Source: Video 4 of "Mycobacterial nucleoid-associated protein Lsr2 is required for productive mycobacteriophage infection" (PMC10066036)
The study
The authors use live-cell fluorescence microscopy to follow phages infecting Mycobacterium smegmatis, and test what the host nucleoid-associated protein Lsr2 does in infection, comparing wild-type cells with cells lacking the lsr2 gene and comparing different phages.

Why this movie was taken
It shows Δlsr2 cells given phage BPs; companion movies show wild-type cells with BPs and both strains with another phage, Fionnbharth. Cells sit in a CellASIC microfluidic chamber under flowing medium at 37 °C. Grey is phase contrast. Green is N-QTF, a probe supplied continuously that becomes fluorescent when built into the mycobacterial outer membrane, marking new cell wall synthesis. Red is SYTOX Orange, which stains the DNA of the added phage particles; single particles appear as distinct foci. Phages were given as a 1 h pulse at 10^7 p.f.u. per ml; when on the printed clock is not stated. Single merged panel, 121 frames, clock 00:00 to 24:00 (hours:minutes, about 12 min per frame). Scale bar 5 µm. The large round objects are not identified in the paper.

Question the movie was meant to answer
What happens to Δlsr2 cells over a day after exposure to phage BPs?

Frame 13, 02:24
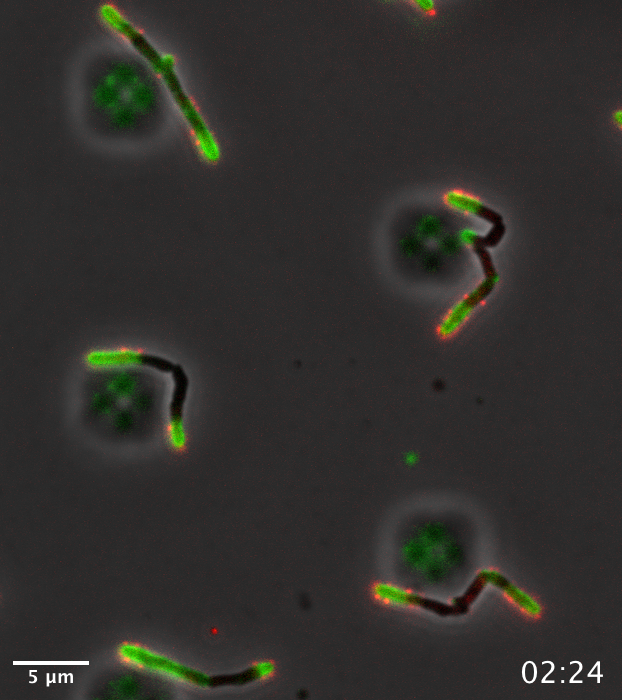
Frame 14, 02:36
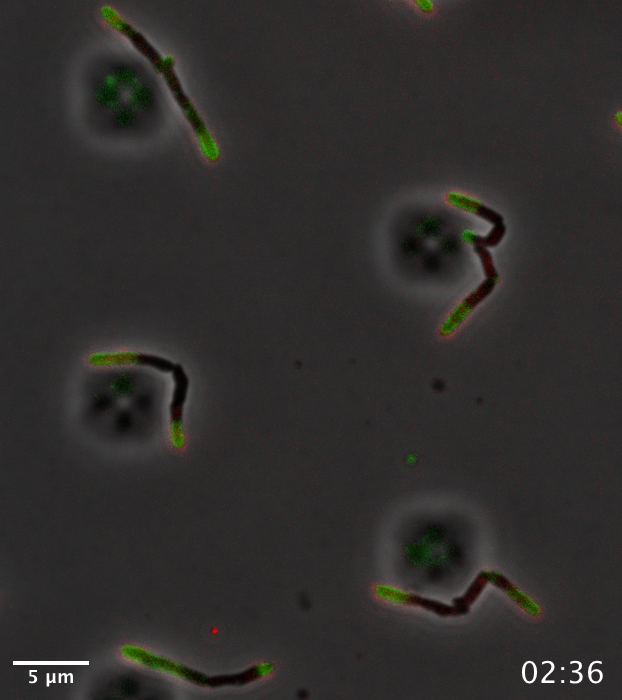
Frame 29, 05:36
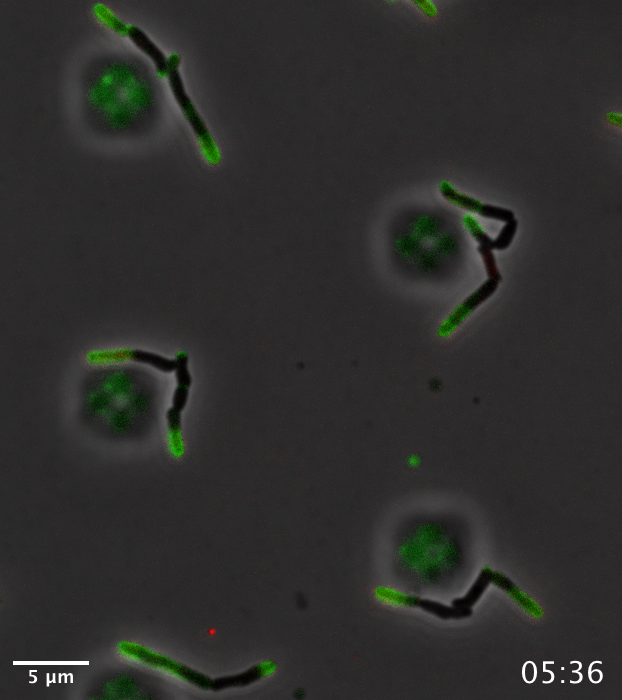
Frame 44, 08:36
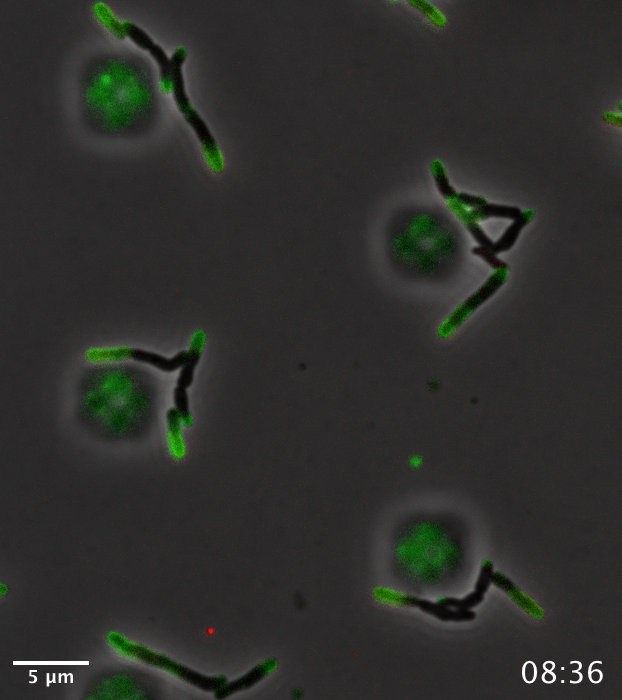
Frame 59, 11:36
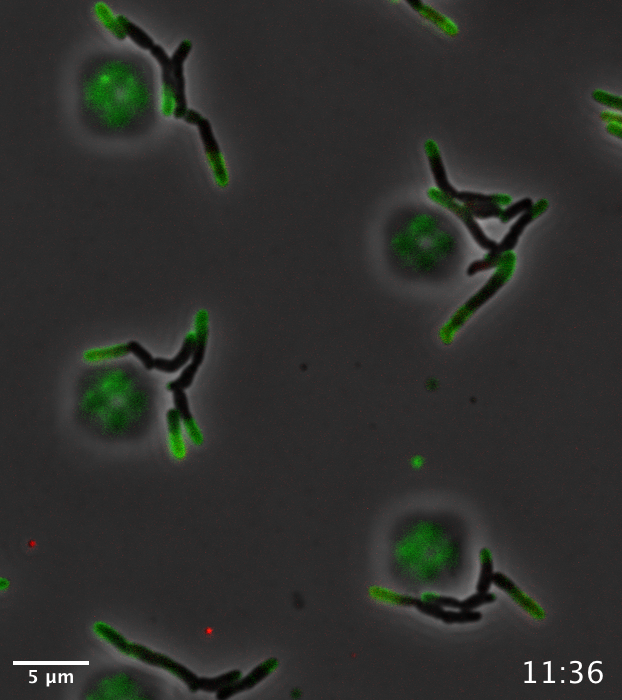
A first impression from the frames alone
About 15 hours of survival and multiplication separate adsorption from the first lysis. Seen: phages bind at about 01:36, cells then divide repeatedly, and the first burst comes between 16:36 and 16:48, followed by collapse. Known: mycobacteriophage lytic cycles usually take a few hours, and BPs is temperate. Inference: most first contacts were non-productive. The later wave came from rare infections upstream, from delayed infection, or from prophage induction in descendants. The wild-type companion is reported to burst first at about 13:36, so most of the delay is not due to losing Lsr2, though about three hours might be.

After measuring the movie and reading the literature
Phage-coated bacteria stall, then burst half a day later
In two filmed fields, mycobacteria coated with phage BPs almost stopped growing at their tips during the phage pulse, yet none was seen to burst for 12 to 15 hours, although in a third film of the same paper BPs bursts cells in under 3 hours.

What decides the cause was not available: there is no phage-free or mock-pulse BPs control, no titre of the phage delivered, no outflow count and no reporter of BPs inside cells. The timing is solid for the fields filmed; its cause is inference.

The first reader's timing holds. In this field of Δlsr2 cells BPs appears on the cells at 01:36, and the first cell bursts at 16:48, 15.2 h later. None of the five main cell groups shows an earlier burst. The wild-type companion repeats it, 12.0 h. The same detector finds Fionnbharth lysis from about 05:30. So the delay is seen in two of the three BPs movies, one field each.

'Divided repeatedly' is too strong: cell area grows 2.6-fold, or 1.4 doublings. Tips slow sharply during the pulse. In the two movies, 14 of 14 tracked tips were at or below 0.13 µm/h just afterwards, against earlier medians of 0.36 and 0.92; six of seven Δlsr2 tips kept extending through the Fionnbharth pulse. But half the BPs tips later resumed, one further S4 tip was untrackable and visibly grew, S4 was slowing before phage, all four movies slow at the pulse, and cells in the third BPs movie kept gaining area for about 2.5 h. Whether phage causes the slowing is untested.

That third movie, with tagged Lsr2 in wild-type cells, is the main test of the interpretation. There BPs begins to lyse cells about 2.5-2.7 h after adsorption (Fig. 5b). BPs is not necessarily slow, so most first contacts in S4 and S5 probably did not lead straight to lysis. That supports part of the reading. It does not choose between lysogeny, phage from upstream, a weak stained stock (viability falls after staining) and delayed completion of the first infection. The last is favoured by old, coated compartments that do burst. High spontaneous induction of BPs lysogens is known. Collapse unrelated to phage is unlikely, since Δlsr2 cells given Fionnbharth fill the chamber. The three-hour strain difference supports nothing.

The paper shows this field intact at 05:12 and lysed at 24:00 and calls BPs infection similar in both strains. I did not find the delay stated or plotted in what I read. The value is mainly a caution: lysis by 24 h here does not show that the first adsorbed phages completed their cycle.

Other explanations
1. Delayed completion of the original infection in slowed cells: about 25%. For: slowed tips, slow area growth, some coated old compartments burst. Against: about 2.5-2.7 h in S11.
2. A weak or different-dose stained BPs stock in S4/S5, as the whole story: about 15%; also compatible with the best explanation. For: viability falls after staining. Against: same nominal 10^7 p.f.u./ml. S11 also differs in strain and pulse time and lacks N-QTF.
3. Lysis unrelated to phage: about 7%. Against: Δlsr2+Fionnbharth cells on the same stated schedule outgrow the field to 24:00. No phage-free control.
4. Missed early lysis in these fields: about 3%.
Separate question, cause of the tip slowing: free dye, buffer, inlet change or light rather than phage, about 40%. For: all four movies slow, S4 slows before phage, S11 cells keep growing, diffuse red in some cells. Against: 6 of 7 Δlsr2 tips keep extending at 0.38 µm/h or more through the Fionnbharth pulse.
lsr2 effect on the 3 h difference: cannot tell, one field each.

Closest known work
Nearest opened: PMC10066036 (the source). Same field and lysis by 24 h; what remains new is the measured 12-15 h gap, its contrast with S11, and the tip slowing, all from single fields.
PMC4557955 (opened, passages): high spontaneous lytic induction of BPs lysogens, a source of late phage; no single-cell timing in the passages read.
PMC13484751 (opened, abstract only available): virulent D29, heterogeneous, asynchronous single-cell infection; no half-day delay stated.
PMC9113562 (not opened, listing): death without lysis in abortive D29 infection.
PMC12172466 (not opened, listing): virulence of Fionnbharth, Muddy, D29.
Five searches returned no report of this gap for BPs.

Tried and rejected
Total green as lysis signal: follows probe supply and display, dips at frames 9 and 14. Red area in S2, S3, S5: mixes mCherry or diffuse stain. Raw dark area: includes pillars; shape-based exclusion is imperfect late. Tip tracking in S11: failed for most tips; one gave slow continued extension, 3.0 to 8.2 px over frames 31-40, so no arrest is claimed there. Tip 2up in S4: bad tracking, excluded. 'Bursts fall mainly in new growth': not counted, with counter-examples, withdrawn. 'Within 12 minutes': sampling was every 24 min, withdrawn. Late dark-area loss in Δlsr2+Fionnbharth after 21:00: not treated as collapse, since frames show outgrowth. Burst order against flow: not tested.

